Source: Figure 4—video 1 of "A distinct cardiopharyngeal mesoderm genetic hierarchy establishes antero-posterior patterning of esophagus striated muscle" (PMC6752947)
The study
The authors use mouse genetics, explant culture and drug treatment to ask how the striated muscle of the esophagus is established in the fetus, and what the receptor MET and its ligand HGF do in it.

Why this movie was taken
It is the control (DMSO only, no inhibitor) for companion movies of explants treated with MET inhibitors. An E14.5 Isl1Cre;R26mT/mG mouse esophagus was dissected with stomach and pharyngeal muscles attached, fixed at both ends and embedded in collagen. Cells of the Isl1 lineage, which include esophagus muscle progenitors, carry membrane GFP, shown here in greyscale; Isl1 is also expressed in peripheral neurons and in the epithelium. Each frame is a maximum projection of a confocal stack (10x objective, planes 2.41 µm), about 15 min apart. The clock reads hh:mm, from 00:00 to 14:30. Coloured lines are manual tracks of individual GFP+ cells, one colour per cell. Single panel; no scale bar, and the frames do not label which end is the stomach.

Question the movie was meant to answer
How do the GFP+ cells behave over time in an explant without inhibitor?

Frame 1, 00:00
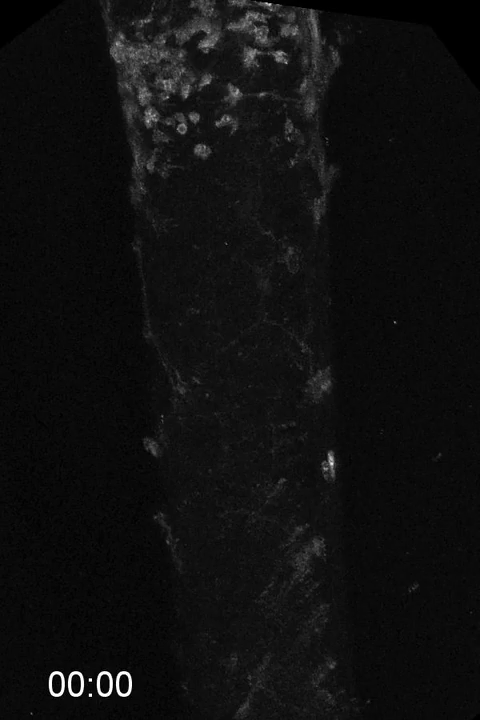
The striated muscle of the mouse esophagus is being built by progenitors that must spread along an organ already walled with smooth muscle. In other work, these Isl1-lineage cells arise from cranial mesoderm and colonize the tube from the pharynx toward the stomach through fetal life, proliferating and keeping a progenitor pool as some differentiate. HGF made by the surrounding tissue can act on MET, a receptor tyrosine kinase that drives motility in other migrating muscle progenitors. This explant, without inhibitor, shows how the cells behave when that signaling is left intact.

At the start, colonization appears partial. GFP+ cells crowd one end, probably the pharyngeal side, then thin to a ragged front of separate cells, some rounded with membrane GFP ringing a dark interior, others irregular with short extensions. A single still cannot tell whether the round ones are dividing, pausing or unhealthy. Beyond the front, most of the wall lacks such cell bodies. The fine branching fibers there, and the strands along both flanks, are probably Isl1-lineage nerves, while the faint streaks at the far end could be nerve or epithelium. GFP alone therefore does not identify muscle progenitors, and direction of movement remains to be seen.

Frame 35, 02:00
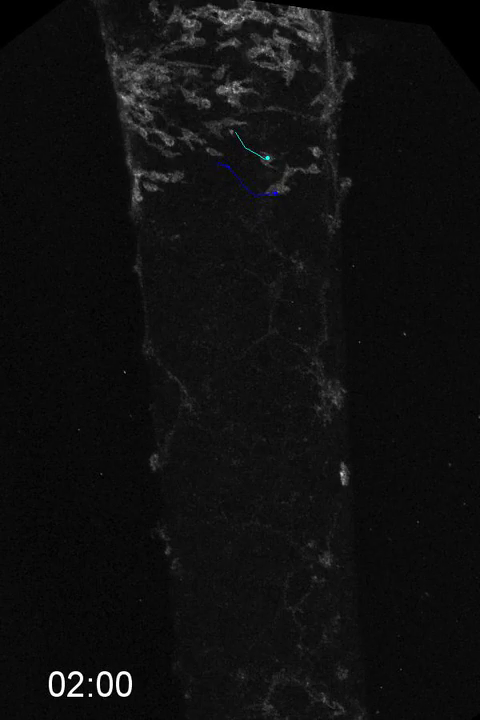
The progenitors have switched from compact to motile shapes and are beginning to explore the wall. Most of the rounded cells at the front are now elongated or branched, including the isolated one that led at the start. Its rounding was therefore reversible, perhaps recovery from dissection or exit from mitosis; occasional round cells farther back could be dividing, though no division is resolved.

The two tracked cells travel obliquely, more across the tube than along it. The leader crosses about a quarter of the width in 90 minutes, well beyond the slight drift of the whole explant, and ends touching GFP+ cells reaching in from the opposite flank. Many neighbors also point across the wall, so the front gains little ground despite active movement. Intact MET signaling probably supports this motility, but this control alone cannot show it.

The far-end streaks vanished within 15 minutes, leaving branched, nerve-like fibers; the streaks were probably another tissue depth, not migrating cells.

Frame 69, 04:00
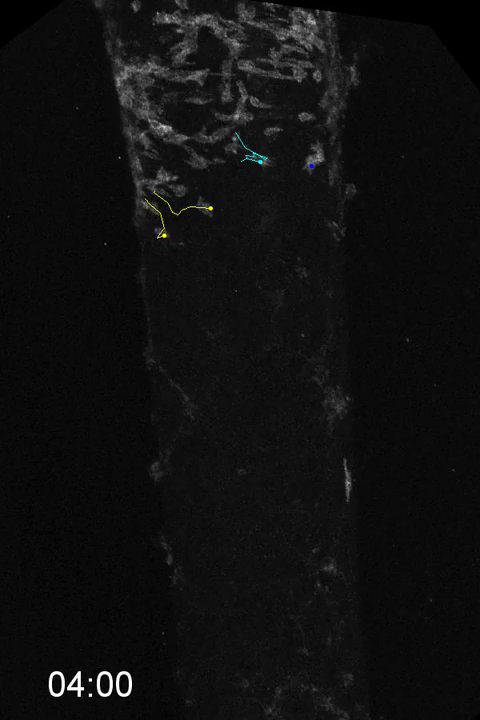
The progenitors are moving back and forth, so speed does not yet translate into colonization. After touching the cell reaching in from the opposite flank, the leader turns back and by 03:30 has returned almost to its starting point. The other cell also withdraws its long process and becomes compact. This mutual retreat resembles contact inhibition of locomotion, though a single encounter cannot establish it. The second tracked cell also reverses and stays local. The leader's track ends there; the mark near the opposite flank at 04:00 has no trail, so it is not evidence of a jump.

New ground is gained at the other flank, where two neighboring cells, already separate at 02:00 as an oval cell and one pressed against the flank, become compact and bright by 02:30. They are therefore two migrants setting out together rather than daughters of a division. Both first move away from the crowd into empty wall; then one turns across the tube while the other stalls. Leaving as a pair may reflect crowding behind them or a permissive patch of wall. The wall fibers fade in place, probably from focus or bleaching rather than nerve loss.

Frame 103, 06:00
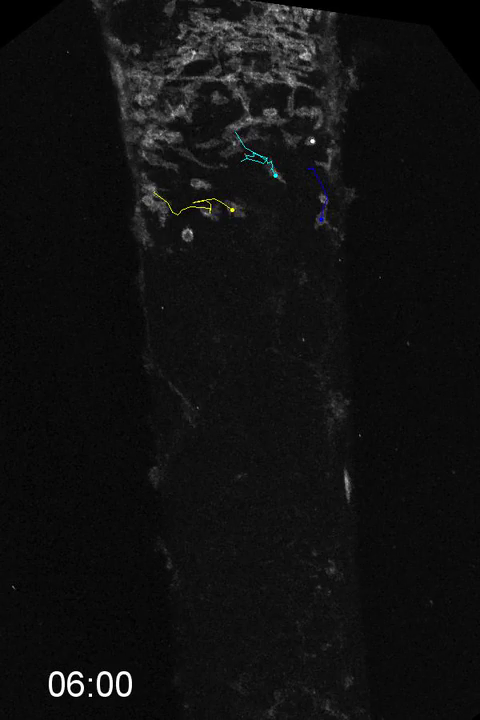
The front now gains ground along the flank opposite the migrating pair, where one progenitor shows the clearest lengthwise migration so far. It barely moves until 04:45, then stretches along the tube's axis and travels steadily into empty wall through 06:00, about a quarter of the esophagus's width, with other GFP+ cells behind it. The flank may offer an aligned path of nerve or matrix, or the crowd behind may bias it outward; neither is tested here.

Elsewhere, motility remains exploratory. Both members of the pair drift back toward the crowd. One track ends at 05:15; the other cell reverses again and crosses the wall past its previous limit. The central cell hovers locally, then edges outward after 05:00. Progress thus comes from uneven runs and reversals rather than a marching sheet.

A rounded cell lies ahead of the pair at 06:00, exactly where a broad, elongated cell had stretched out at 05:45. If it is the same cell, it rounded within 15 minutes and may be entering mitosis, as may the round cells, two of them touching, seen briefly in the crowd from 04:45 to 05:00, but no cleavage is resolved.

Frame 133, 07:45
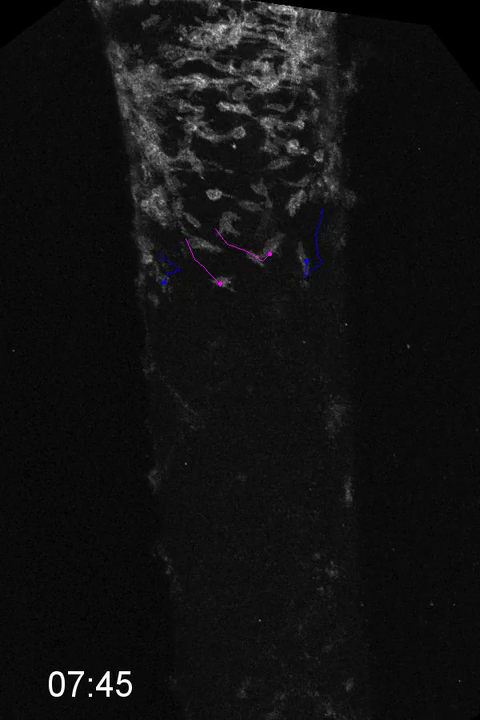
The front now advances across nearly the whole width of the esophagus, as GFP+ progenitors behind move into the gap that separated the leaders from the crowd. The rounded cell ahead of the pair probably becomes the elongated migrant found in its place at 06:15. It runs obliquely into empty wall until 07:15, then stops with a branched tip. No division is resolved, so rounding here may be a brief pause between runs, though mitosis is not excluded.

Another round cell appears at 06:45 where the remaining pair member had doubled back beside a neighbor. It touches an elongated profile, and by 07:00 only elongated cells lie there, one of which crosses the wall; either the round cell spread again or its neighbor was the migrant. On each flank a cell moves outward, then turns. The central cell converges on another moving along the flank; both tracks then end, so the outcome is unclear.

Leaders changing course while others follow suggests crowding or contact biases random motility outward, although a guidance cue could do the same.

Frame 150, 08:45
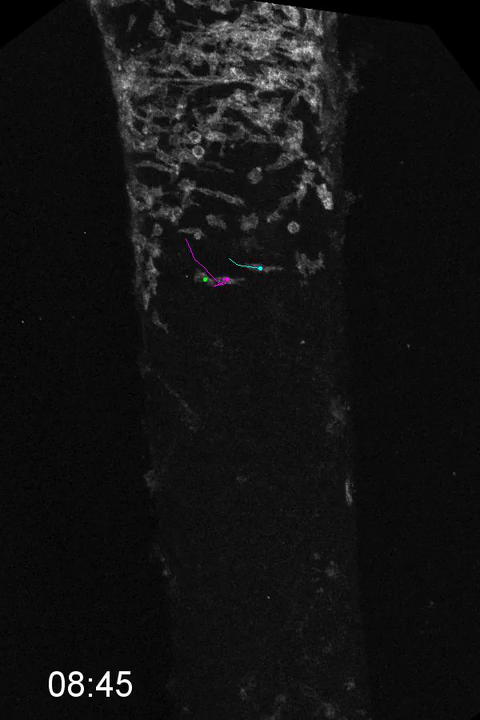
The progenitors now spend most of their motility travelling around the wall, so the central front holds its position while one flank advances. The foremost central cell shuttles back and forth after 07:45, flattens across the tube and gains almost no length. A follower visible behind it by 08:15 catches up and lies end to end with it at 08:45, without an obvious retreat, so contact does not always repel. Another cell just behind stays compact until 08:30, then stretches and runs crosswise. Many cells in the crowd share this orientation, perhaps guided by circular smooth muscle or its matrix, which are unlabelled here.

Along the flank nearest the follower, slender GFP+ cells now extend beyond the central leader. On the opposite flank, the tracked cell rounds and backs up by 08:00; branched cells occupy that area later.

Within the crowd, two round cells lie close together at 08:45 where a broad, bright and rapidly changing cell mass stood at 08:15 and 08:30. This is a candidate division or two neighbors rounding together, with no cleavage seen. A round cell beside them at 08:15 becomes irregular instead, so it is probably not their mother.

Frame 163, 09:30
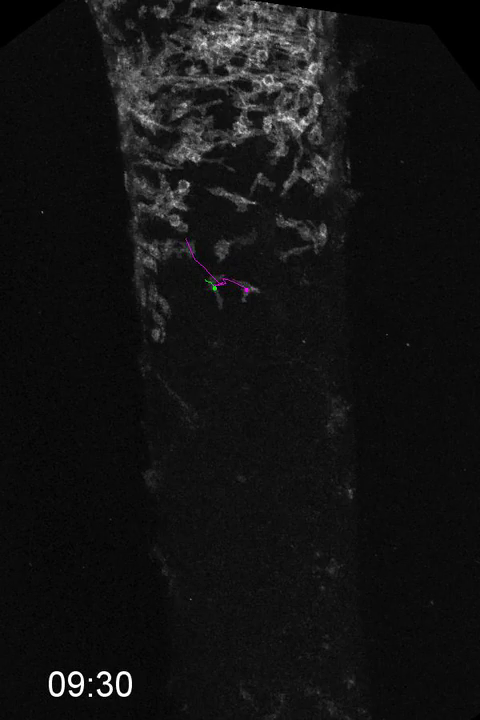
The two leading progenitors separate after their contact, suggesting that an encounter can redirect cells after a delay. They remain end to end at 09:00 while the follower already extends a thin process away from the crowd. By 09:15 the leader slides across the wall and slightly outward, and by 09:30 it has a branched tip. The follower's body then shifts along its new process toward the space vacated. This weakens my earlier reading that this contact did not repel, though the cells could have parted by independent wandering.

The crosswise runner nears GFP+ cells at the opposite flank by 09:00, and its track then ends. Cells there are farther back by 09:30, so that flank loses ground, while the leading flank fills with cell bodies and gains only slightly.

Behind the front, an isolated round cell becomes a single elongated cell by 09:00, and others round up near the leading flank. Rounding therefore often looks like a reversible pause; no division is resolved.

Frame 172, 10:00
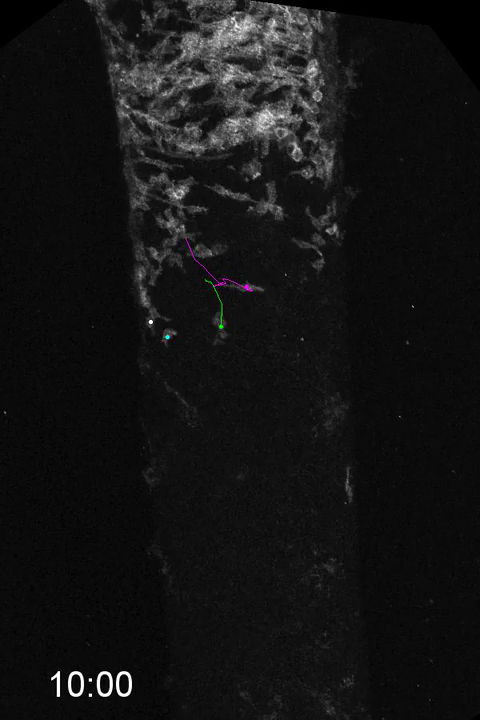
The follower now becomes the leader: freed from contact, it turns from circumferential wandering to a fast run along the esophagus. The thin process it held at 09:30 anticipated the direction, as its body follows that line at 09:45 and is well into empty wall by 10:00. The former leader hardly moves and stretches crosswise instead. Leadership is therefore exchangeable, and long axial steps remain possible despite the frequent crosswise alignment. Release from contact may have permitted the run, but a local cue could also explain it.

At the leading flank, a compact cell separates from the stream; this opens the front more than it advances it. The opposite flank regains a little ground.

Behind the front, a single round cell at 09:30 is replaced at 09:45 by a row of touching round profiles, at least two and perhaps three. A division could supply two of them, but a third would mean that a neighbor also rounded, so the row is not proof of cleavage. Another cell rounds at 09:45 and elongates by 10:00, without clear division.

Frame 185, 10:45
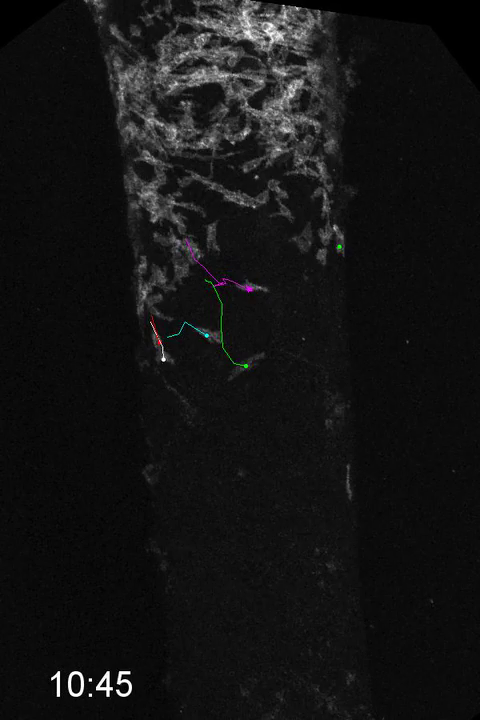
The new leader slows after its axial run and turns around the wall, while cells behind it begin filling the ground it crossed. It still moves outward until 10:30, lies crosswise by then, and gains little length by 10:45. The compact cell that left the flank stream backs up slightly, then elongates and crosses to the leader's earlier path. The former leader stays nearly still, stretched crosswise, so even open space does not ensure movement.

Along that flank, one progenitor advances lengthwise and a second follows almost the same line. Such single-file movement suggests a shared permissive track, perhaps matrix or nerve, or following between cells; neither is tested. On the opposite flank, several cells turn lengthwise by 10:30, but the front there gains little.

Behind the former leader, a broad cell probably rounds by 10:15 and remains round at 10:30. Irregular and elongated cells occupy the area by 10:45, but a neighbor was already there, so division remains unproven.

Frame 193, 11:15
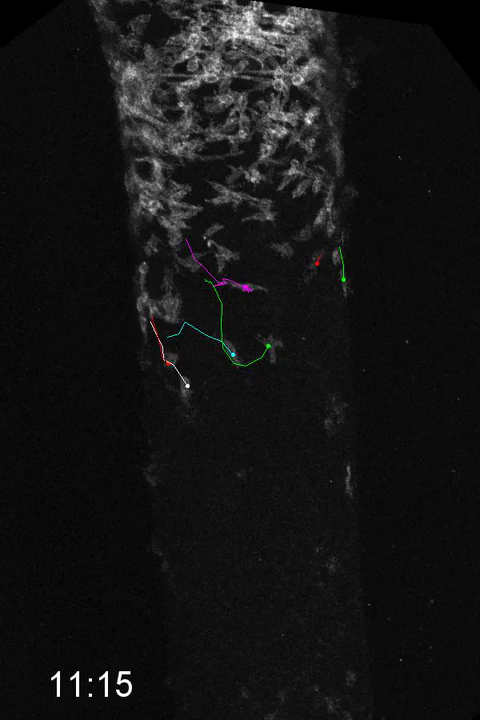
The most advanced position changes hands again: the central leader turns back toward the crowd, while the first of the two single-file progenitors becomes the farthest cell out. The retreating leader crosses the wall in open space and has a branched tip by 11:15, with no visible contact to repel it, so its reversal probably reflects intrinsic wandering or an unseen cue. The former flank cell turns inward at 11:00, then runs outward and obliquely. It now lies beside, and parallel to, one of the nerve-like Isl1-lineage fibers that has crossed this part of the wall since the movie began, within about a cell's width of it. The fiber was there before the cell arrived, so it is not the cell's own process and could be serving as a track, although one cell running alongside it does not prove guidance. Its companion follows the first part of that path, then slows.

The compact cell's successor moves into the ground the leader vacated, but the former leader remains stretched crosswise and almost motionless. On the opposite flank, a slender progenitor advances lengthwise, and a neighbor shifts slightly outward, so that side is catching up.

Several ring-shaped round cells stand out deep in the crowd at 11:15, possibly mitotic, but no cleavage is resolved.

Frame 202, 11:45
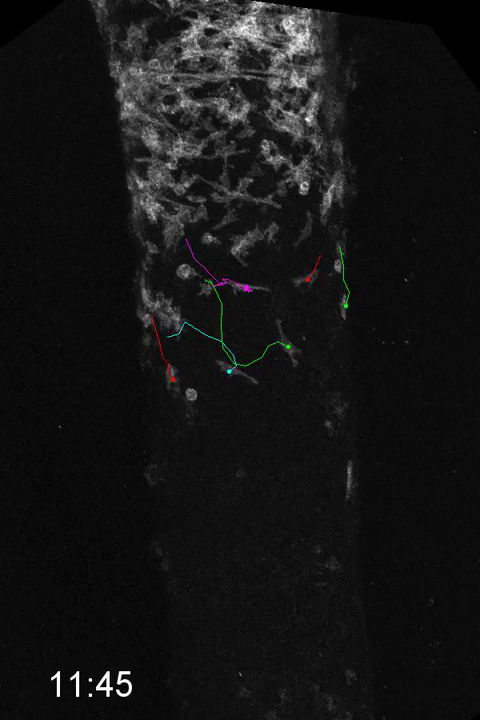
The front's farthest progenitor stops and rounds up while slower cells close in behind it. It has moved only slightly farther out and is already compact by 11:30, and by 11:45 it is a ring of membrane GFP in empty wall, where its track ends. It could be entering mitosis or pausing between runs, as earlier rounded cells did; no cleavage is visible. Its companion stretches lengthwise and nearly catches up.

The retreating central leader keeps crossing the wall, then turns slightly outward with a process at each end, so its reversal was a turn rather than a sustained return. The compact cell's successor turns crosswise and gains little length. On the opposite flank, the slender progenitor continues lengthwise and its neighbor moves outward, then crosswise.

Near the stationary former leader, one irregular cell probably rounds while a round neighbor appears to spread into a branched shape. Such opposite changes side by side suggest that each cell switches shape on its own schedule.

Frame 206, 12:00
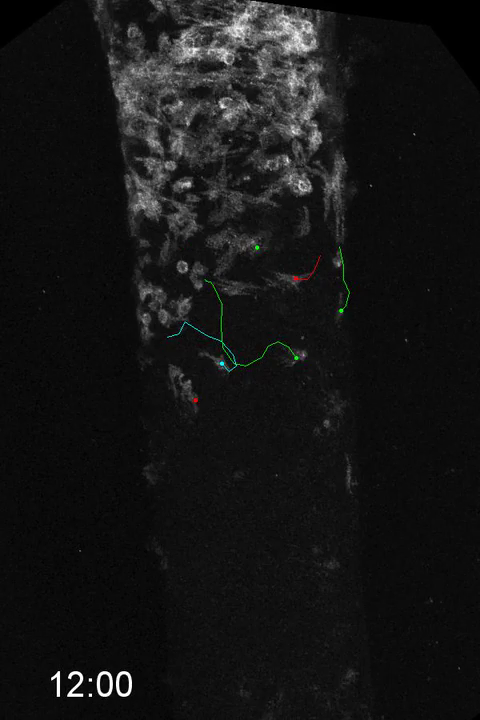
The progenitors pause their spread, and the stream behind the leading flank becomes compact. Broad, irregular cells there at 11:45 are replaced by several separate rounded ones. So many neighbors changing within 15 minutes fits a local loss of adhesion or rise in contractility better than coincident mitoses. The rest of the crowd gives no clear sign of joining in: long crosswise cells persist there, only blurred by softer focus. Rounding is therefore coordinated among these neighbors at most, which qualifies my suggestion that each cell switches shape wholly on its own schedule.

At the tip, the round farthest cell is gone, and two irregular, elongated profiles lie side by side where it and its companion were. The rounded cell most simply spread again, perhaps as the companion drew alongside. Daughters are possible, but no cleavage is seen and the new mark has no trail.

Between the flanks, the compact cell's successor backs up and shortens, while the former central leader edges outward and contracts. On the opposite flank, the slender cell slows; its neighbor stretches crosswise toward the nearly stationary former leader. The front therefore gains almost nothing.

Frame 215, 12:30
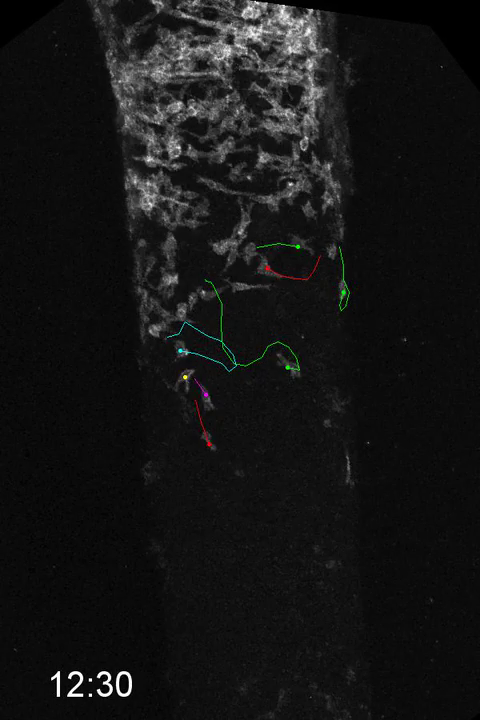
The progenitors of the leading-flank stream end their pause and spread again, so their rounding was mostly reversible. Many compact cells there are irregular or joined in chains by 12:30, though a few remain round, and the crowd resolves into branched, crosswise cells as focus sharpens.

At the tip, one progenitor runs outward along the esophagus, about a fifth of its width in 30 minutes, and sets a new farthest point. A second follows nearly the same path after 12:15, and a branched third sits behind it; these two become separate only as one broad profile at 12:15 splits. Three cells where a leader and one companion stood at 11:45 makes a division here more plausible, but no cleavage was seen and a cell from the stream could have joined.

Other cells cancel this gain: the compact cell's successor crosses back to the leading flank, the former central leader edges out then turns back, and the slender cell opposite reverses. Behind them, two neighbors cross the wall in opposite directions, so circumferential alignment does not impose one direction of travel. The long-stationary former leader still holds its place.

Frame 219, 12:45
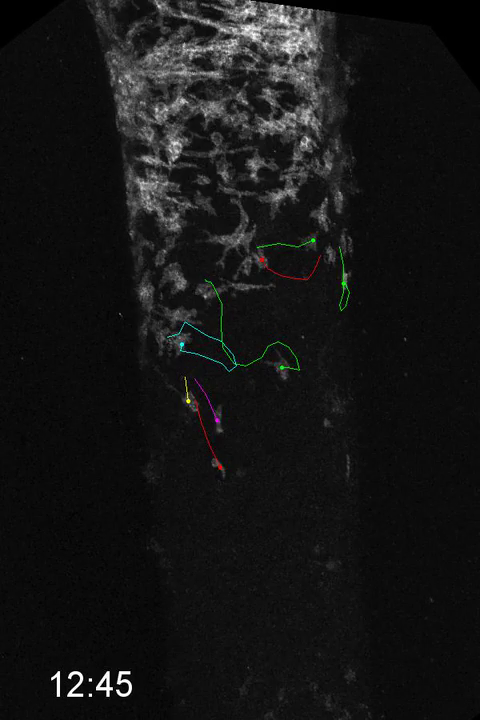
Three progenitors now lead colonization as a loose group, each moving outward along the esophagus by roughly an eighth of its width in 15 minutes. The branched cell at the rear, which held back at 12:30, joins the run, and the spacing between the three stays almost constant. They are separating from the flank stream, so crowding directly behind them cannot be the immediate push. The rear cell lies at the end of the nerve-like fiber that the earlier leader had run beside, but the two ahead are already past or to the side of it, so the visible fiber cannot be their only guide. Matrix, mutual following or a local cue could contribute; none is tested here. The leader looks more compact at 12:45, perhaps nearing another pause.

Elsewhere the progenitors spread without gaining ground. The string of compact cells behind the leading flank gives way to broader, irregular cells, and a cell near the middle extends several long processes. The compact cell's successor backs into the flank stream, the former central leader barely shifts, and the slender cell opposite keeps retreating. Of the two that crossed in opposite directions, one continues toward its flank while the other stalls and becomes compact beside its neighbors.

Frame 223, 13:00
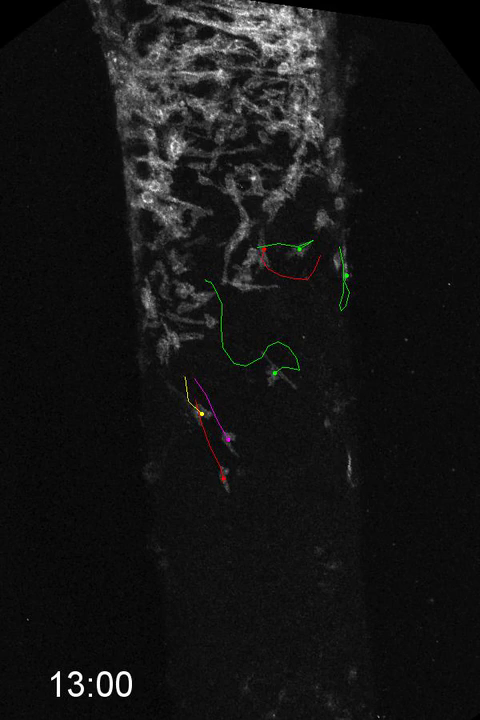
The three leading progenitors keep colonizing outward, but their runs are no longer matched: the front cell slows to about half its previous pace, the second slows less and closes on it, and the rear cell slows and angles inward, away from its original flank, so it gains no length on the leader. The group is thus losing its common step, as expected of cells that are not held together or pushed from behind. The slowing leader, already compact at 12:45, has extended a short outward process, so this looks like a pause in speed rather than rounding.

Farther back, the many-armed central cell has probably drawn in its side processes to form one long strand along the esophagus, its tip meeting the stationary former leader. Near the opposite flank, crowd cells also form a lengthwise chain. Axial alignment is thus gaining over crosswise spread here, perhaps through process-to-process contact.

The former central leader extends long oblique processes but its body barely moves, and the cell that had crossed toward the opposite flank reverses. Two touching round cells stand out in the crowd; no cleavage is seen, and sharper focus may reveal them.

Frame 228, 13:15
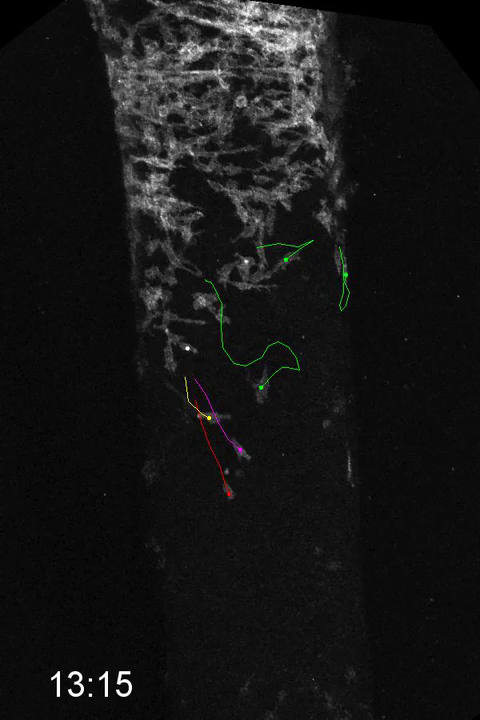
The progenitors' lengthwise alignment proves short-lived. The long axial strand and the chain near the opposite flank are both gone by 13:15, leaving short, branched cells and renewed crosswise alignment. Process contacts probably formed and broke, so my reading that axial alignment was gaining described a transient state, although a focal shift could contribute. The stationary former leader remains in place.

The leading trio loosens further: the front cell still moves outward, the second veers obliquely, and the rear cell slows and stretches crosswise. The former central leader loses its long oblique processes, and its body advances outward between them. These extensions may have been exploratory, since neither predicted its path.

Behind them, the reversing central cell rejoins neighbors beside the former leader, while the slender cell opposite stops retreating. The paired round cells give way to irregular, spread shapes, and a single ring-shaped cell stands out deeper in the crowd; no cleavage is resolved.

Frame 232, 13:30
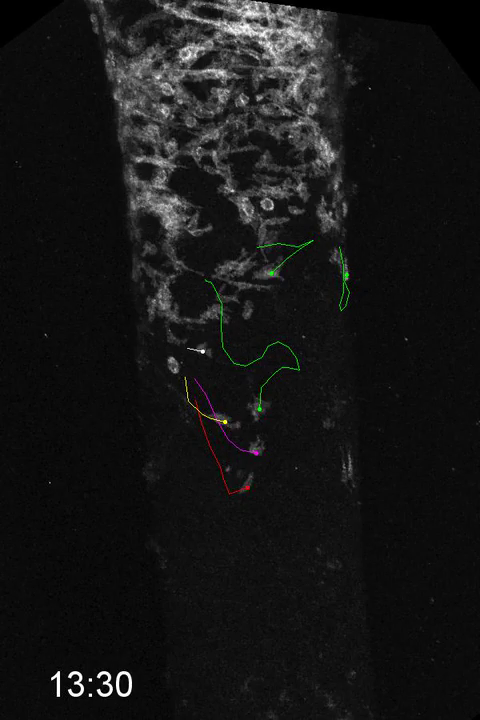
The three leading progenitors swap lengthwise migration for travel around the wall, so the front gains no length. All three turn toward the same flank within 15 minutes: the front cell makes a sharp turn and edges slightly back, while the two behind gain only a little ground. A shared turn with no visible contact favors a common local cue, perhaps circular matrix, over independent wandering, though three cells could agree by chance. The former central leader instead keeps moving outward, narrowing its gap to the trio.

Behind them, several cells become round or oval with sharp membrane rings, including two near the central chain where irregular cells lay and one at the tip of the leading flank. Elongated neighbors persist, so this is scattered rounding, unlike that of the flank stream at 12:00, and focus may exaggerate it. Deep in the crowd, the earlier ring-shaped cell stays in place but looks angular, with bright internal membrane; that could be division or spreading, and no cleavage is resolved. The stationary former leader remains stretched crosswise.

